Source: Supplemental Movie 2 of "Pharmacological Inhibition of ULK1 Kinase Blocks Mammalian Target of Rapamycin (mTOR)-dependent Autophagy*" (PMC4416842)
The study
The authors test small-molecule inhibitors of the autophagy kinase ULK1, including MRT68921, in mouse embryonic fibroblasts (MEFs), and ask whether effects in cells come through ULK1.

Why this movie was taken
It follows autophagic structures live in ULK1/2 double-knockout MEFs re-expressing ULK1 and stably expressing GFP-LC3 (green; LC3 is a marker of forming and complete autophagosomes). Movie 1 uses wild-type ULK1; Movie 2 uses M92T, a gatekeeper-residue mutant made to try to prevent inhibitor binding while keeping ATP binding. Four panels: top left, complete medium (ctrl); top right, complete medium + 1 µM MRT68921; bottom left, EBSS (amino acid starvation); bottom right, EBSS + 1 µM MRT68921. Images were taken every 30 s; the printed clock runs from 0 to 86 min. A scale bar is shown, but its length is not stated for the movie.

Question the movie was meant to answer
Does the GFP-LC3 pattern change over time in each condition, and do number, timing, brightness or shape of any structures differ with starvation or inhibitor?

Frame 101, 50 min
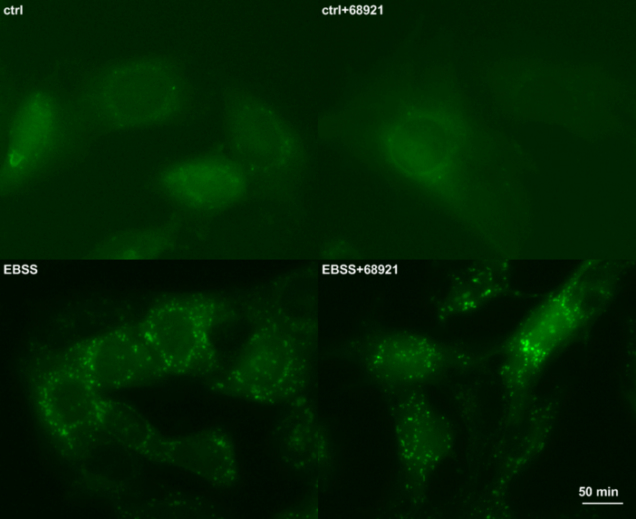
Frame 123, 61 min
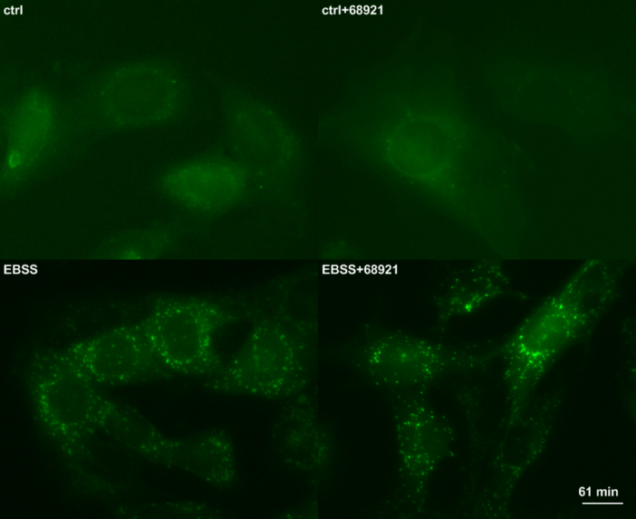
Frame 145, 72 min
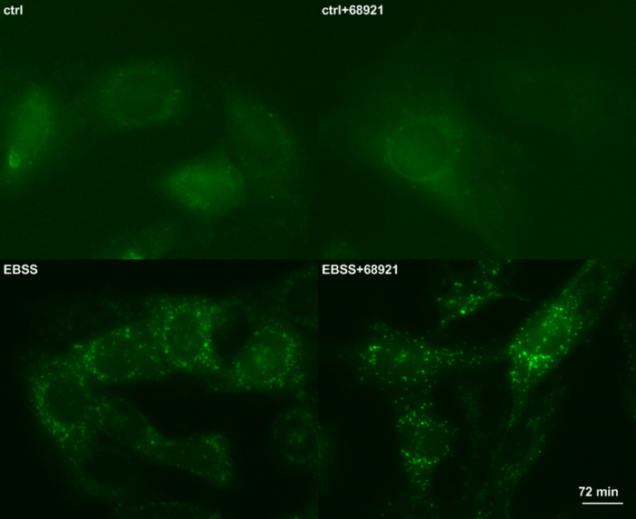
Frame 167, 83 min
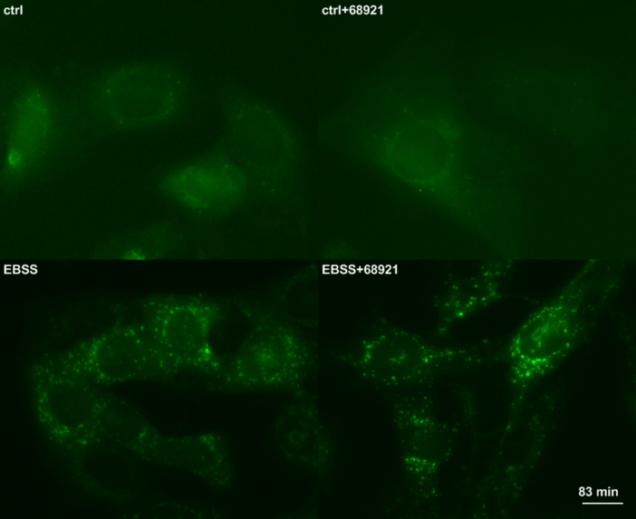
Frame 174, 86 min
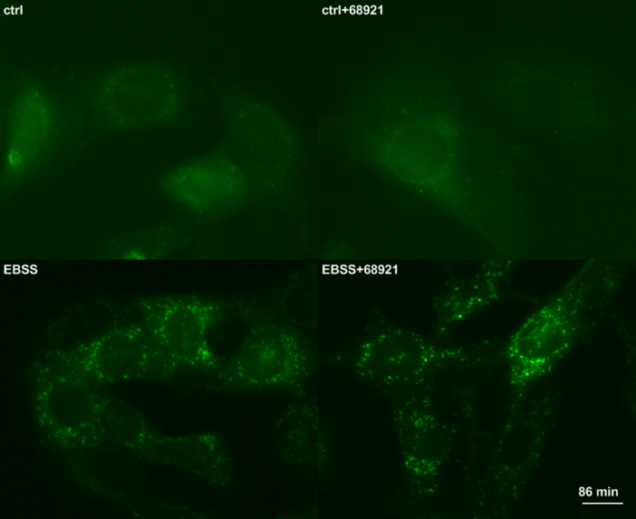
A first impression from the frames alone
A long-lived straight LC3 strand grows from the juxtanuclear cluster, then resolves into a rod and a file of puncta. In the frames, a thin straight strand leaves the cluster by about frame 119, is still attached at about frames 139-145, then shortens and gives way to separate puncta. Typical autophagosomes are round, so a structure that keeps its place for roughly 20 min is unexplained by the background. Inference: it could be a tubule drawn from autolysosomes (lysosome reformation) that fails to sever for some time, autophagosomes queued on one stable microtubule bundle, or GFP-LC3 bound to the bundle itself. A scission delay would be notable if MRT68921 also lowers VPS34 signalling or hits another kinase.

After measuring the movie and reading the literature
A lasting LC3 thread in one starved cell
In one starved, inhibitor-treated mouse cell, a thin straight thread of the autophagy marker LC3 linked the bright cluster beside the nucleus to a distal spot for about 15 minutes, and a bright rod then left the cluster along the same line; whether it is a membrane tubule or a row of small vesicles cannot be decided from this one event.

What the thread is, and whether the drug matters, cannot be tested here: there is one colour, no lysosome or microtubule label, and one clear event (1 thread, 1 cell).

The thread itself is real. Starved fibroblasts normally show round LC3 vesicles. In an elongated EBSS+MRT68921 cell, a thin straight line joins a bead by the juxtanuclear cluster to a distal bead from about frame 117 to 148, about 15 min. Paths are 97-100% straight and brighter than both flanks along at least 95% of their length in 15 of 15 frames. Contrast on that axis was weaker before frame 115, and no panel-wide focus jump marks its onset. It is about 4-5 um long if the movie bar is 10 um (inference).

The first reader's story needs correcting. Both beads precede the line, which fills in between fixed ends; outward growth is not seen. Later, cluster material enters the base, and a rod detaches near frame 149 and moves along the same axis as the outer thread dims. The tail puncta lie beyond the old tip, so they are not shown to be fragments.

My leading reading, about 45%, is an LC3-positive membrane tubule on a microtubule. Simulated rows of typical local puncta that were equally smooth came out much brighter than the thread. But a row of dim vesicles remains close behind, about 35%: width is at the blur limit, the brightness pattern is largely lost in 2-4 min, and the automatic linker held this thread for only 10 detections against 39 for bead chains in Movie 1 EBSS. Random punctum pairs give strand-like paths in all starved panels, with or without drug.

One other cell in the panel has fainter line-like structures. I recognised no isolated thread at the sites viewed in Movie 2 EBSS or Movie 1, but this was not a blind per-cell count. No claim about inhibitor-treated cells in general follows.

The source paper does not report the thread in the text read or Figs 1-4. The nearest work opened, from the same group, shows LC3-containing lysosomal tubules that bud in about 30 s but persist about 300 s under VPS34 inhibition. Those needed mTOR activity, and MEF reformation tubules were scored at 8-9 h starvation. A thread at about one hour therefore fits ordinary lysosome reformation poorly. That timing is the only modestly new point, and it depends on the thread being a tubule at all.

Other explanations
1) Unresolved row of small or dim LC3 vesicles on a stable microtubule bundle, about 35%. For: widefield blur; changing brightness pattern; bead chains in all starved panels pass the line detectors; 2.5% of random punctum pairs in this cell give a strand-like path (93 of 3703; that count includes the cluster and may include the thread). Against: no gaps in 15 of 15 frames; typical puncta would give a brighter row.
2) Elongated phagophore or ER/ERGIC/Golgi-linked LC3 membrane, about 8%. For: base lies on a curved juxtanuclear ribbon. Untested: no marker.
3) GFP-LC3 bound directly to a microtubule bundle, about 6%. For: straightness. Against: ends at two beads; no wider fibre network seen.
4) Fold or thin process of cytosolic GFP-LC3, about 5%. For: the cell is thinning and Movie 1's smooth detector hit was such a process. Against: lies inside the cell, starts and ends at puncta.
5) Noise/compression, under 1%: present in about 30 consecutive frames.

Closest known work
Nearest: PMC4585463 (Munson et al. 2015, same group; passages opened): LAMP1 tubules, over 90% also mCherry-LC3 positive; bud in about 30 s in control, persist about 300 s with VPS34-IN1, read as failed scission. Same: an LC3-containing thread that stays attached. Different: U2OS, complete medium, VPS34 inhibitor, lysosome label, springs back; mTOR inhibition abolished them. Left as new: one thread lasting about 15 min in EBSS+MRT68921 (probable M92T) MEFs, identity unknown.
PMC8632344 (passages opened): MEF LAMP1 tubules at 8-9 h EBSS; over 5 um very rare.
PMC6697732 (passages opened): WHAMM-dependent autolysosome tubules, NRK cells, 8 h starvation.
PMC5632962 (passages opened): toxin-induced LC3 tubules in CHO cells; starvation alone gave none.
PMC2995476 and PMC7463258 (search abstracts only): autophagosomes on microtubules; MRT68921 as a NUAK1/ULK1 inhibitor. No paper with this thread found in ten searches; search covers titles and abstracts only.

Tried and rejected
A brute-force line fit gave no output. A line-minimum filter was dominated by edges, clusters and chains. Null tracing between random puncta gave strand-like paths in 93/3703 (this cell), 34/3501 (left cells), 41/4000 (Movie 2 EBSS), 63/4000 (Movie 1 EBSS) and 55/2508 (Movie 1 EBSS+drug) pairs, so straight links arise by chance and are not drug-specific. Persistence linking favoured crowded chains over this thread. Growth and break-up were not supported by kymograph. Width does not separate tubule from row. Pattern stability was low by 2-4 min.

